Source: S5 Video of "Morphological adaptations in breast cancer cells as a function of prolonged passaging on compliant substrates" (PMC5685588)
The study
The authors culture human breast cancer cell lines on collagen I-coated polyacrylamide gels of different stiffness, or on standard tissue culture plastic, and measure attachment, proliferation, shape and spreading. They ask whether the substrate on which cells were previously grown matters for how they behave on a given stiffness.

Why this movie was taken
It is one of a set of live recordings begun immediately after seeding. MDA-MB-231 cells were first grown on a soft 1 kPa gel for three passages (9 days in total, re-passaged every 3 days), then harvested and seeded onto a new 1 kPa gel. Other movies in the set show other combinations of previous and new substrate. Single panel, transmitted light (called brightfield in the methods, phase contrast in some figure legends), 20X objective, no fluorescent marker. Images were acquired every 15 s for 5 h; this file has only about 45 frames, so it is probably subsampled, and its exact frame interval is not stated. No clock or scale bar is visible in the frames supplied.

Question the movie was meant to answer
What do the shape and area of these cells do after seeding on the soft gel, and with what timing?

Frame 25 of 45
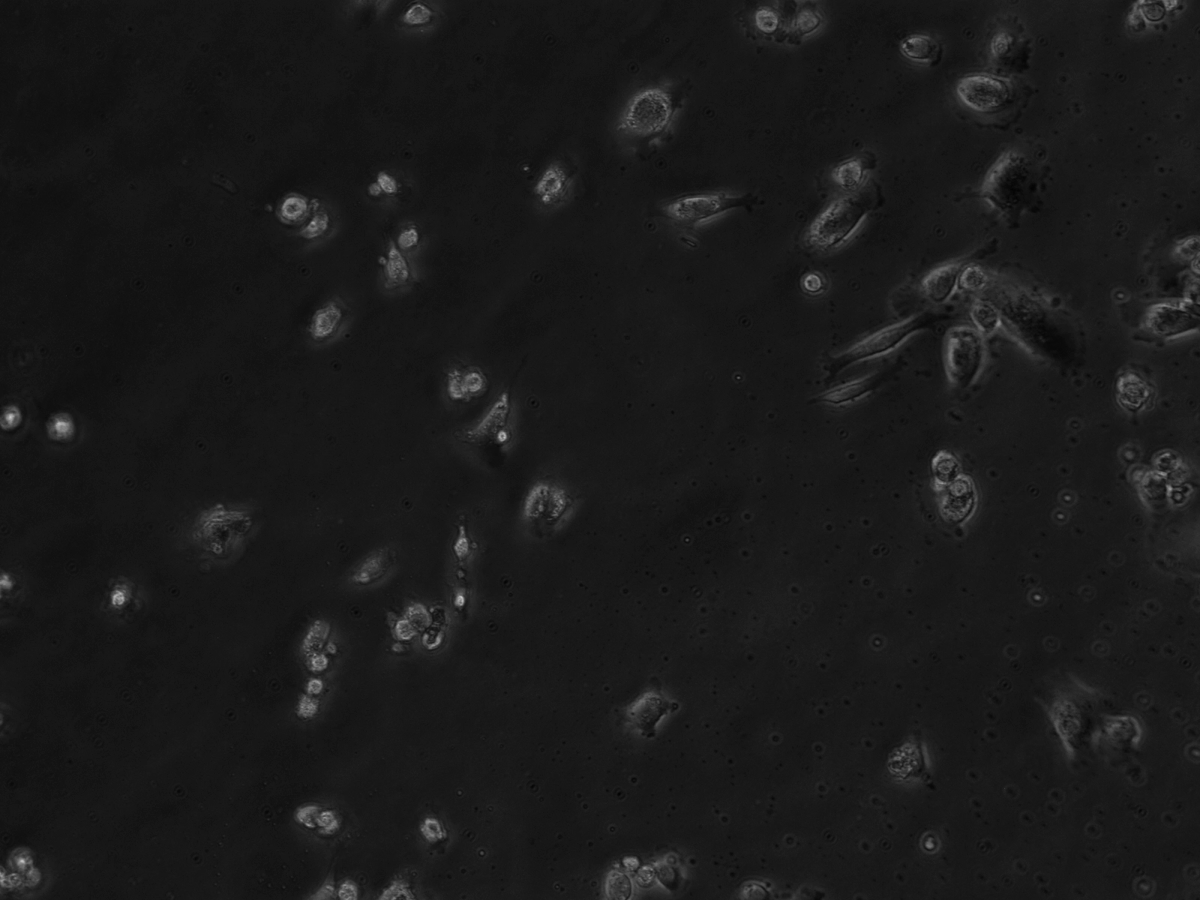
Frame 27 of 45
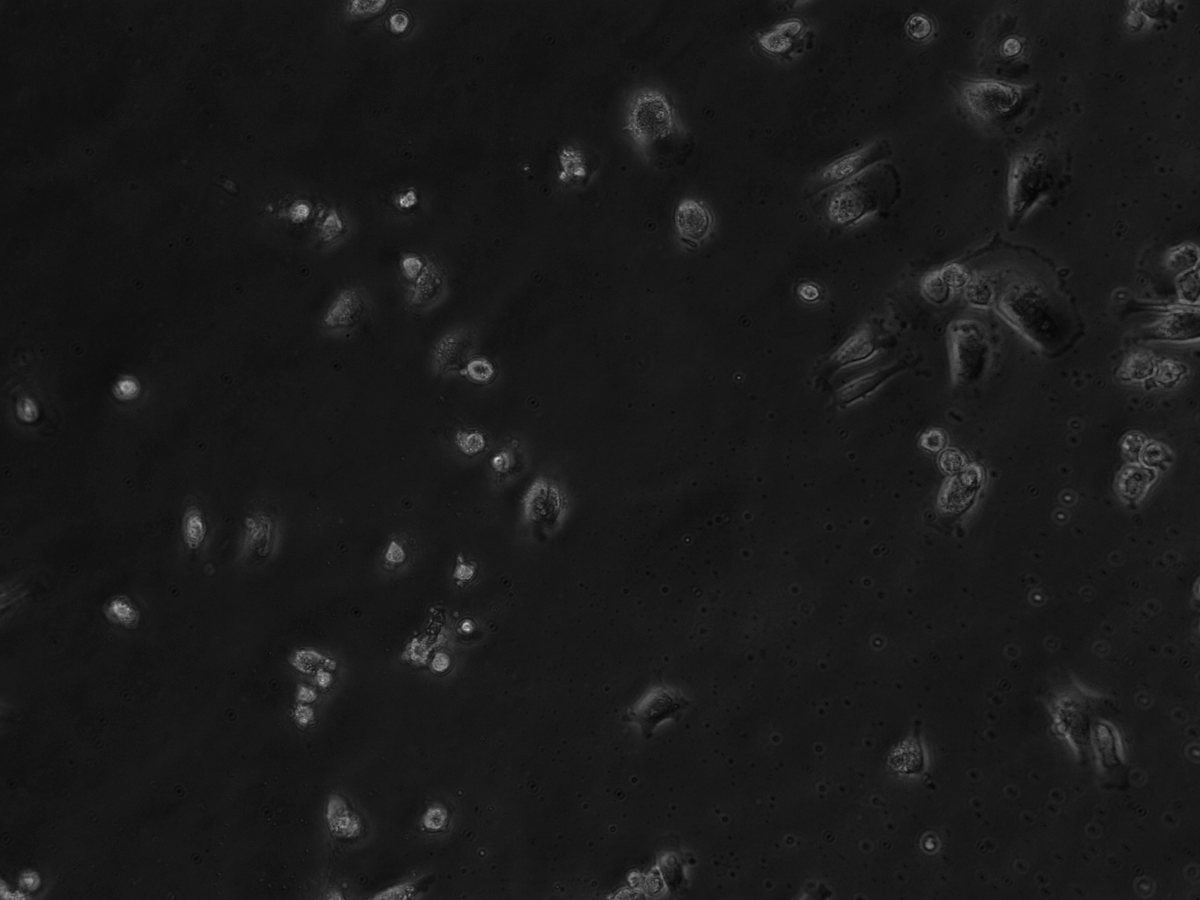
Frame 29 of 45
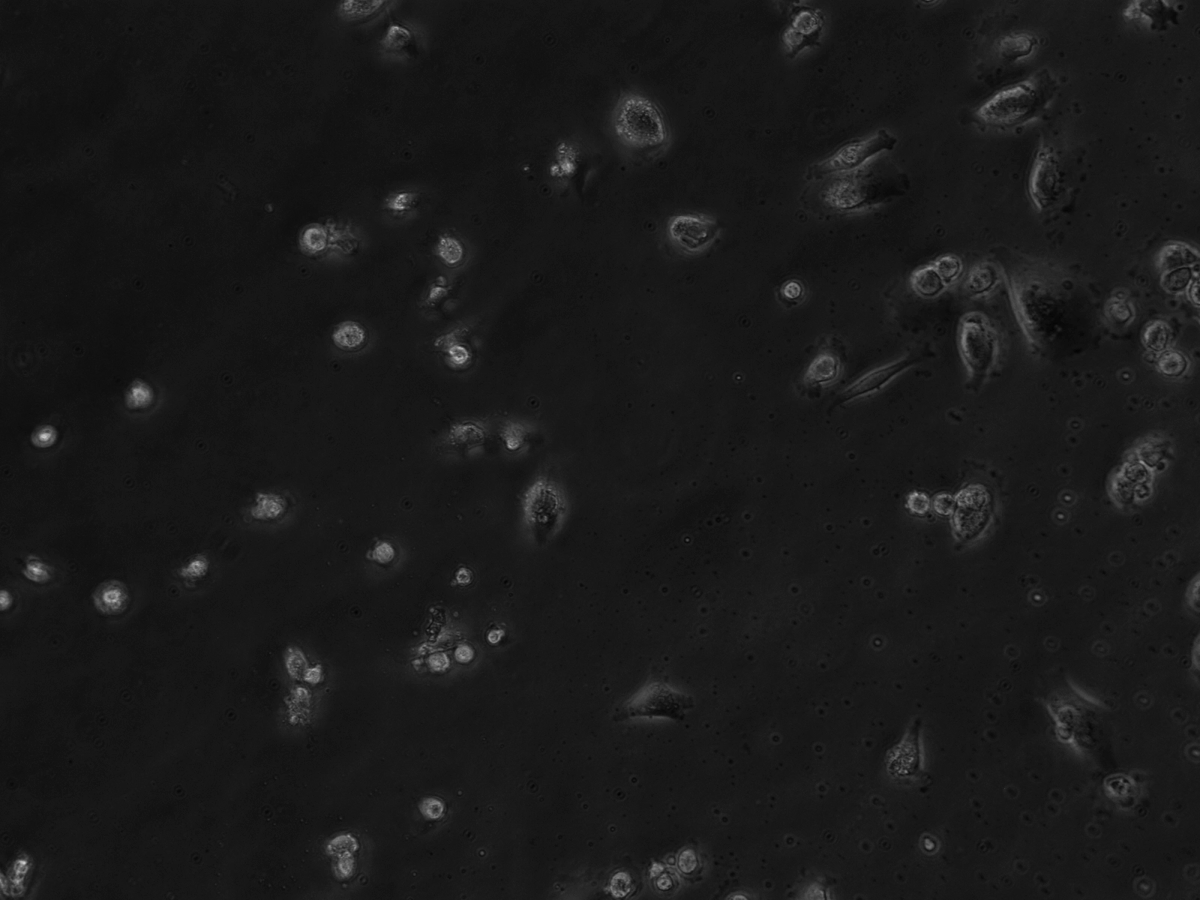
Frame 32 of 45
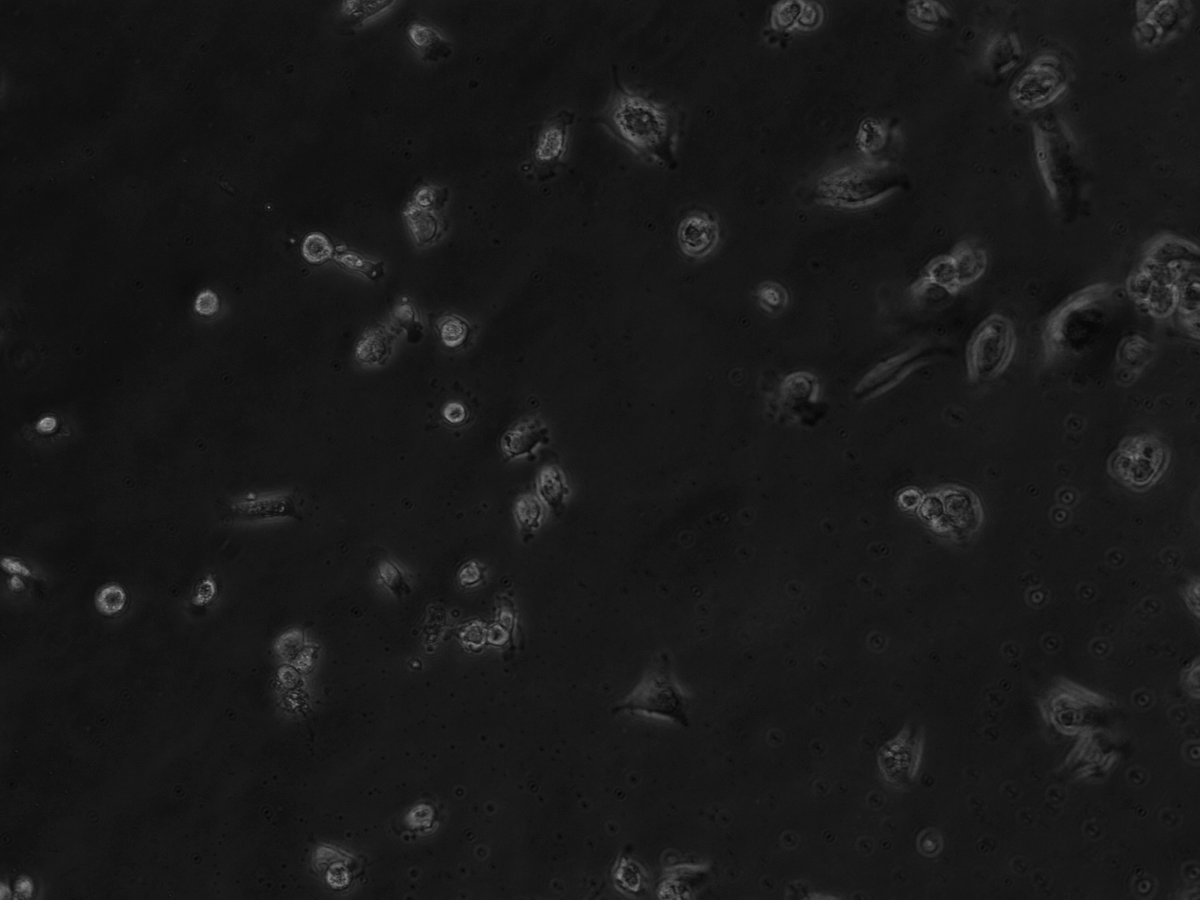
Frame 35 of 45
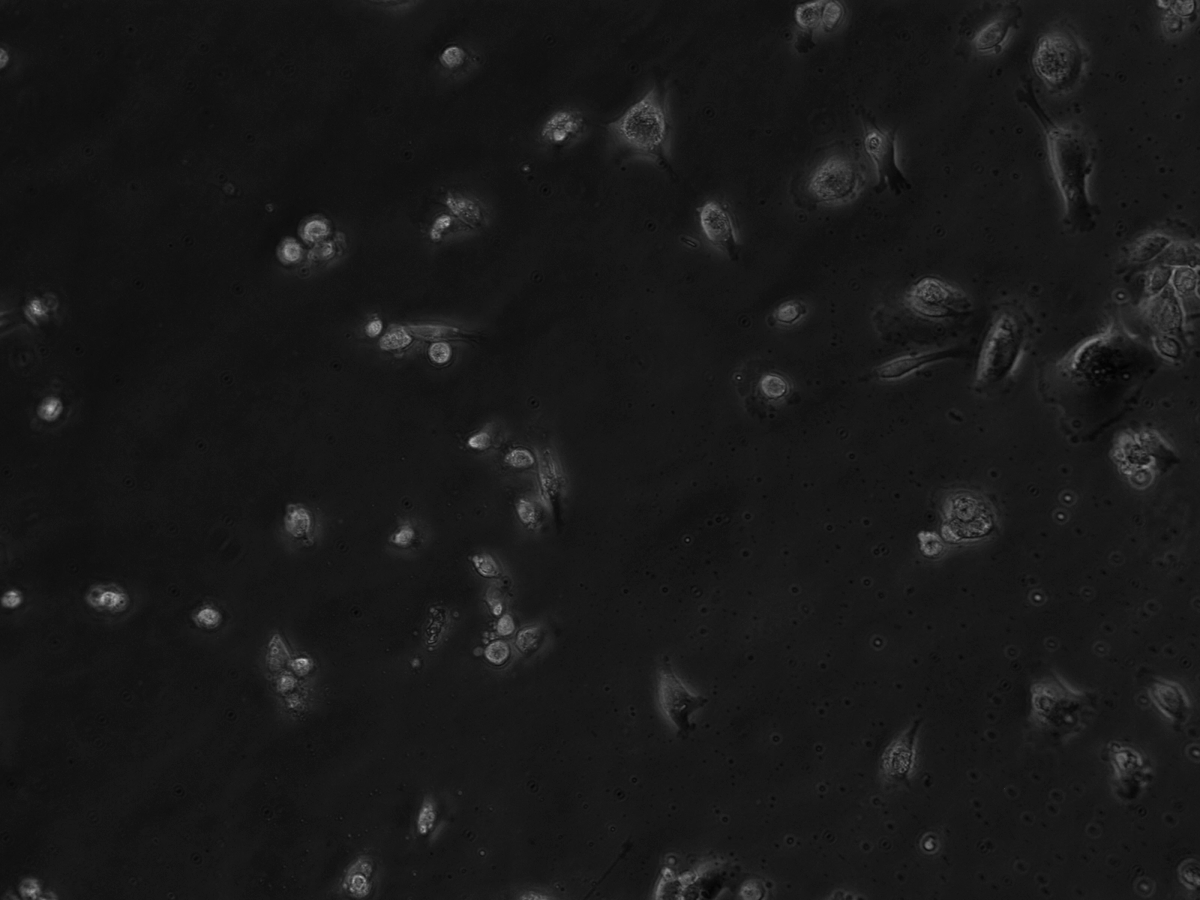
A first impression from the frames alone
A rounded cell travels on a sustained course while nearby round cells stay put. Seen: the cell is nearly still until about frame 24, then moves toward the upper-left pair and joins it around frames 34-35. It covers about two to three of its own diameters per frame near frames 31-33. Two other round cells on the left barely move over frames 31-34, including the one that later becomes two-lobed. Inference: a uniform flow or stage shift would be expected to move those cells too, which weakens the drift explanation and favours rounded, amoeboid-like migration or pulling by an unseen tether. A loosely held cell rolling past firmly held neighbours remains possible. Known: tumour cells can migrate in rounded, weakly adhesive modes, mainly described under confinement, so such movement on an open soft gel would be unusual.

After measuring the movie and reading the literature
Loose round cancer cell shifts and joins neighbours
One unspread breast cancer cell really does travel about nine cell widths and stops against a pair of cells, but at least one other round cell in the same movie and about six bodies in another gel movie also shift, so displacement of a loosely held cell is more likely than, though not proven over, active crawling.

What cannot be settled comes first. Whether this cell crawls or is carried needs free debris tracked at 15 s, or inhibitors. The debris test was tried on this file and was inconclusive.

The movement itself is real. One round cell near the left edge pauses over frames 21-25, then travels up and to the right and stops against a pair at frames 33-34. Its two fastest steps are 2.4 and 2.7 diameters. The stage did not move, and the median cell moved only about 3 pixels in those steps. The course is less steady than described: it slows over 27-31, steps back once, and two steps make half the path. Nor was it still before: apparently the same cell left a group at frame 18 and made two jumps of 76 and 57 pixels.

It is not unique. A second round cell in this movie makes steps of up to 120 pixels in nearly the opposite direction, and also stops against a cell. That makes 2 confirmed long-distance movers in S5, and 2 of 2 end at other cells; how often chance would give that was not measured. In S4, about six bodies shift, all up or up-left, with no stage movement, which suggests common drift. One is small enough to be a fragment. S3 gave only 2 plausible links of 6, both small, and S1 none. S2 links were not verified singly. I withdrew a ranking of movies by large-step percentage, because too many links failed inspection.

I favour a loosely held cell displaced in bursts and caught by its neighbours (about 60%). Against this, the two S5 cells moved in different directions, one neighbour stayed still, and the net path is fairly straight. Active rounded movement remains possible (about 23%), but no stable bleb, polarity or strand is visible.

The figures of this experiment, Fig 8 and Fig 9, report shape and mean spreading, not movement. The authors do mention strong cell-cell and weak cell-matrix interaction on soft gels. By eye, two Fig 8C panels captioned 103->103 show the same cells as S5, captioned 1->1, so the soft-gel premise is uncertain. Time and scale drawn from Figs 8 and 9 give a peak of about 3-4.5 um/min (inferred).

The nearest opened paper describes leader-bleb migration of confined melanoma cells; rounded forms of this cell line are described in 3D collagen. What is left as new is one ambiguous track on an open gel.

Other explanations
1) Active rounded (amoeboid-like) crawling, about 23%. For: 0.89 net/path, still neighbour, opposite headings of the two S5 cells. Against: no stable bleb or front-rear shape in any frame viewed; reversal at 28->29. Untested below the frame interval.
2) Pulled by a tether or through the gel, about 7%. For: final heading to the pair, whose cell shows protrusions facing the traveller at f33; 2 of 2 S5 movers end at cells. Against: no strand in f28, 29, 31-34. Thin tethers not excluded. No chance rate for meeting a cell was computed.
3) Uniform flow across the whole field, about 6%. Against: still neighbours (which may be better attached) and no common heading in S5. For: S4 shows a common heading.
4) Identity swap, about 4%. Against: isolated, matching size and brightness. Stage shift is excluded.

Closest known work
Nearest opened: PMC5906457 (passages): confined A375 melanoma cells migrate by a leader bleb at 1.79 um/min, directionality 0.88. Same: low adhesion, similar speed and straightness. Differs: confinement, visible bleb, other cell type.
PMC6853323 (passages): MDA-MB-231 in 3D collagen; round cells dominate soft-fibre gels where migration is low; fast amoeboid cells with TGF-beta in stiff-fibre gels. Same: cell line, round form. Differs: 3D pores.
PMC11327030 (passages): MDA-MB-231 in 3D collagen, rounded with bleb-like extensions at 6 mg/mL; mean 0.07-0.4 um/min by condition. Differs: 3D, slower than this cell.
PMC2711623 (not opened, abstract): cells influenced by distant neighbours on fibrin gels.
Left as new: only one, possibly passive, long move of a round MDA-MB-231 cell on an open gel. Six searches found no paper on this event; open-access titles and abstracts only.

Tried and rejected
Stage jump or splice at the event: rejected. Small-patch registration: unreliable at 32-33 and 37-38, unused. Linking all cells: false long links in crowds. Isolated-round-cell links: viewed for S5, S3 and half of S4; 4 of 16 S5 and 4 of 6 S3 links rejected, so the percentages and the ranking across movies were dropped. Debris test in S5: inconclusive. Suspected S4 stage jump at f1-2: not found, but those links were left out as possible settling. Visible tether: none found.

